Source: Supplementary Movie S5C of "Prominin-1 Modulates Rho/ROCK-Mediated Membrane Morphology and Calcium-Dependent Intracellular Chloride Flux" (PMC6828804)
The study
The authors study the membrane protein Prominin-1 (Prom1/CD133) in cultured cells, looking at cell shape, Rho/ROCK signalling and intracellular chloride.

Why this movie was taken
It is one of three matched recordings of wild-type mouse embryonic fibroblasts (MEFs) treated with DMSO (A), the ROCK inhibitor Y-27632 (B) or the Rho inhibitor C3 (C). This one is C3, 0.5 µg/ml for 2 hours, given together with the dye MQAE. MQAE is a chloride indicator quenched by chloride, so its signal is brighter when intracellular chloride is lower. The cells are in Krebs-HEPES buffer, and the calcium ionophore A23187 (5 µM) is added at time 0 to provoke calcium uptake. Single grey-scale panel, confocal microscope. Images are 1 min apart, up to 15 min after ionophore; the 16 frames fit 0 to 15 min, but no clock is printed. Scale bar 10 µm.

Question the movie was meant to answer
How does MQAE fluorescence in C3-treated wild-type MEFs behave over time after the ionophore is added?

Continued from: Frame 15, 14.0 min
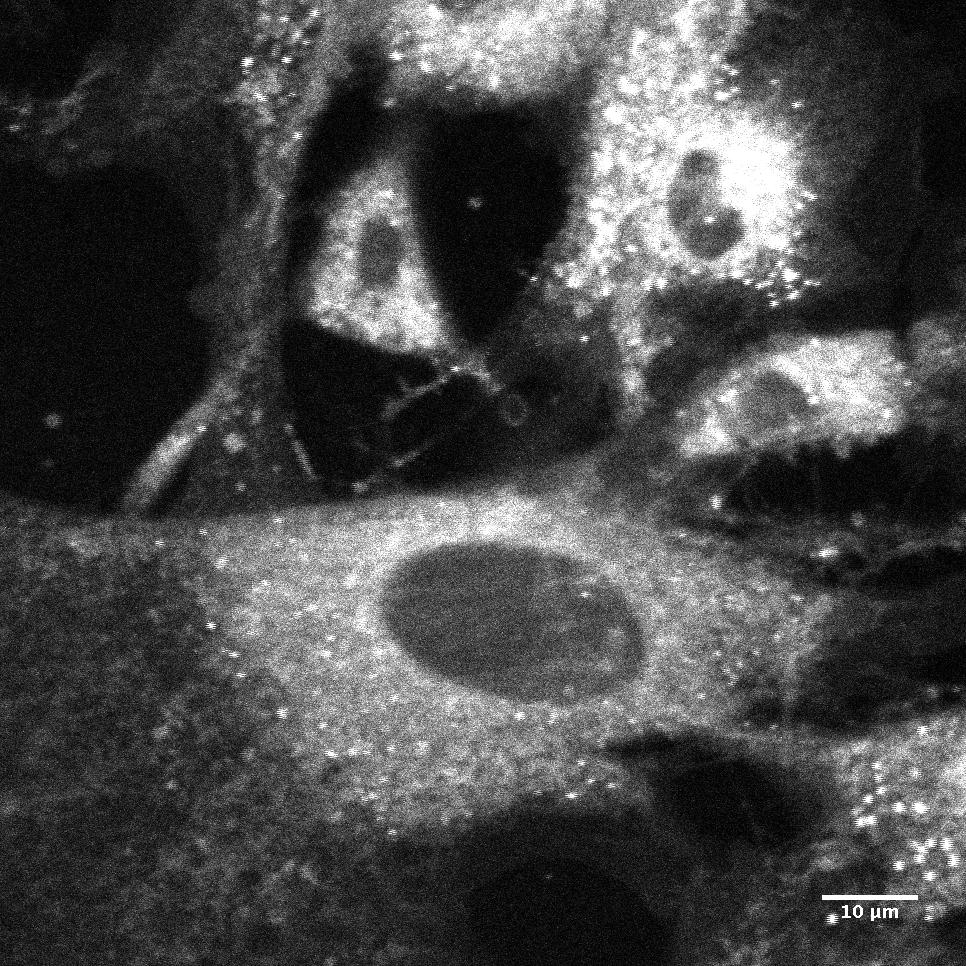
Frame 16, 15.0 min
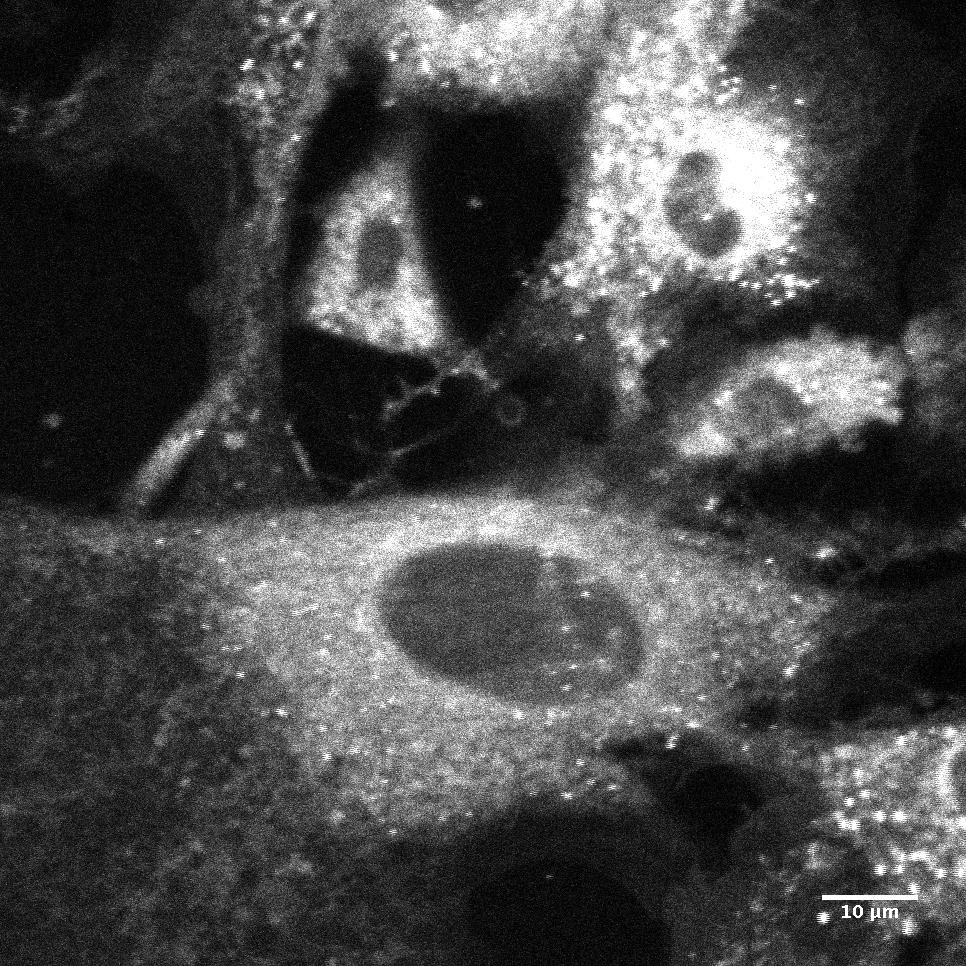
The fibroblasts end the recording with MQAE well above its starting level: three- to fivefold around the flat cell's nucleus, but only twofold in its thin periphery. They may still hold low chloride under C3, although chloride alone would not raise two parts of one cytosol so unequally. In this last minute the flat cell's perinuclear cytosol is level or dims by up to 5%, the compact cell barely changes, and the lobed-nucleus cell stays saturated on the display. The early rise, steady climb and late plateau argue that C3 does not abolish the response.

The elongated cell dims slightly as its nucleus and the threads below it blur, and cytosol bordering the flat cell's nucleus dims with it. Defocus or thinning explains this more simply than chloride re-entry, since other cells hold steady and the granular cell brightens by about a tenth. The elongated cell's underside bulges become fewer and blunter, continuing the bleb turnover.

More puncta show across one side of the flat cell's nucleus, where a few were already visible; they are probably vesicles or mitochondria above or below it. In the granular cell, a curved bright rim around a dimmer area, perhaps its nucleus, comes into view, and a dim rounded margin several micrometres wide now fills part of the dark gap between it and the flat cell. This could be a spreading bulge, but its appearance together with the other changes makes a focus shift likely.

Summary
Fibroblasts load chloride through transporters and release it through channels, some of which calcium opens. A23187 lets calcium in, and MQAE brightens if chloride then leaves. After a dim baseline, MQAE in the C3-treated cells rose by about a tenth in the first minute and reached about 1.5 times baseline at 2 min, twice at 4 min, 2.8 times at 8 min and 3.4 times at 12 min, then levelled at about 3.7 times by 14–15 min. Regions differed within the flat cell, whose outline hardly moved: perinuclear cytosol rose three- to fivefold until about 13 min, the nucleus about 3.4-fold, slowing from 10 min, and the thin periphery only twofold, levelling by 8–9 min. The lobed-nucleus cell saturated the display. This may report lasting chloride loss, but probably not that alone.

The cells also remodelled. Bright puncta became distinct by 3–4 min. The compact cell withdrew its tail mostly by 7 min, leaving retraction fibres, while the elongated cell formed bleb-like bulges and rounded its far end by 14 min. Some contraction therefore probably persisted, and dye concentration adds to the signal: the compact cell's mean rose at 6–8 min while its total did not.

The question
In C3-treated wild-type MEFs, MQAE fluorescence increases after ionophore, most steeply between 1 and 2 min, then steadily to about 13 min, with a plateau at 14–15 min and no return to baseline. The direction and timing of the fluorescence are clear. The chloride reading is weaker. Intracellular MQAE constants of 3–9 per molar in neurons [PMC2526990, PMC4678706] would allow less than a doubling even for 80 mM lost, and a lone speck in a cell-free gap also brightened about 3.5-fold, so dye handling, focus or display must contribute. There is no ionophore-free record.

The matched fields suggest C3 does not suppress the rise. Under DMSO, cell signal dipped to about 0.7 of baseline at 5 min and then rose to about 1.5; with Y-27632 it rose to about 1.2 by 3–4 min and fell to about 0.7. Each is a single field, the DMSO field changes abruptly between 5 and 6 min, and another wild-type recording from the study rose more than threefold, so C3 cannot be said to enhance the response.

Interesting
First, the elongated cell blebs and retracts despite C3 (7–15 min). In mouse fibroblasts, calcium ionophore activates both RhoA and ROCK [PMC11548655], so incomplete Rho block is plausible, or calcium may activate myosin directly. Bulges already stood at cell edges at 0 min, so the ionophore need not have started them. I am fairly sure of the shape change, but unsure of its cause. Rho-GTP pulldown, myosin light-chain phosphorylation and added blebbistatin or a myosin light-chain kinase inhibitor would test this.

Second, puncta sharpen from 3–4 min and cluster beside the lobed nucleus. They may be calcium-stressed mitochondria or dye-rich acidic vesicles. The DMSO cell carries bright puncta too, from time zero, so they do not require C3. Their appearance is clear, their identity is not, and focus contributes. Co-imaging MitoTracker and LysoTracker in z-stacks, with and without extracellular calcium, would separate these.

Third, the flat cell's nucleus and thin periphery start equally dim, yet end about 3.4-fold and twofold brighter. Freely exchanging chloride should scale both alike, so dye redistribution, out-of-focus light or thickness change probably contributes; a true chloride difference is less likely. I am confident of the difference, but not of its meaning. MQAE lifetime imaging, calibrated in each compartment, would test it.

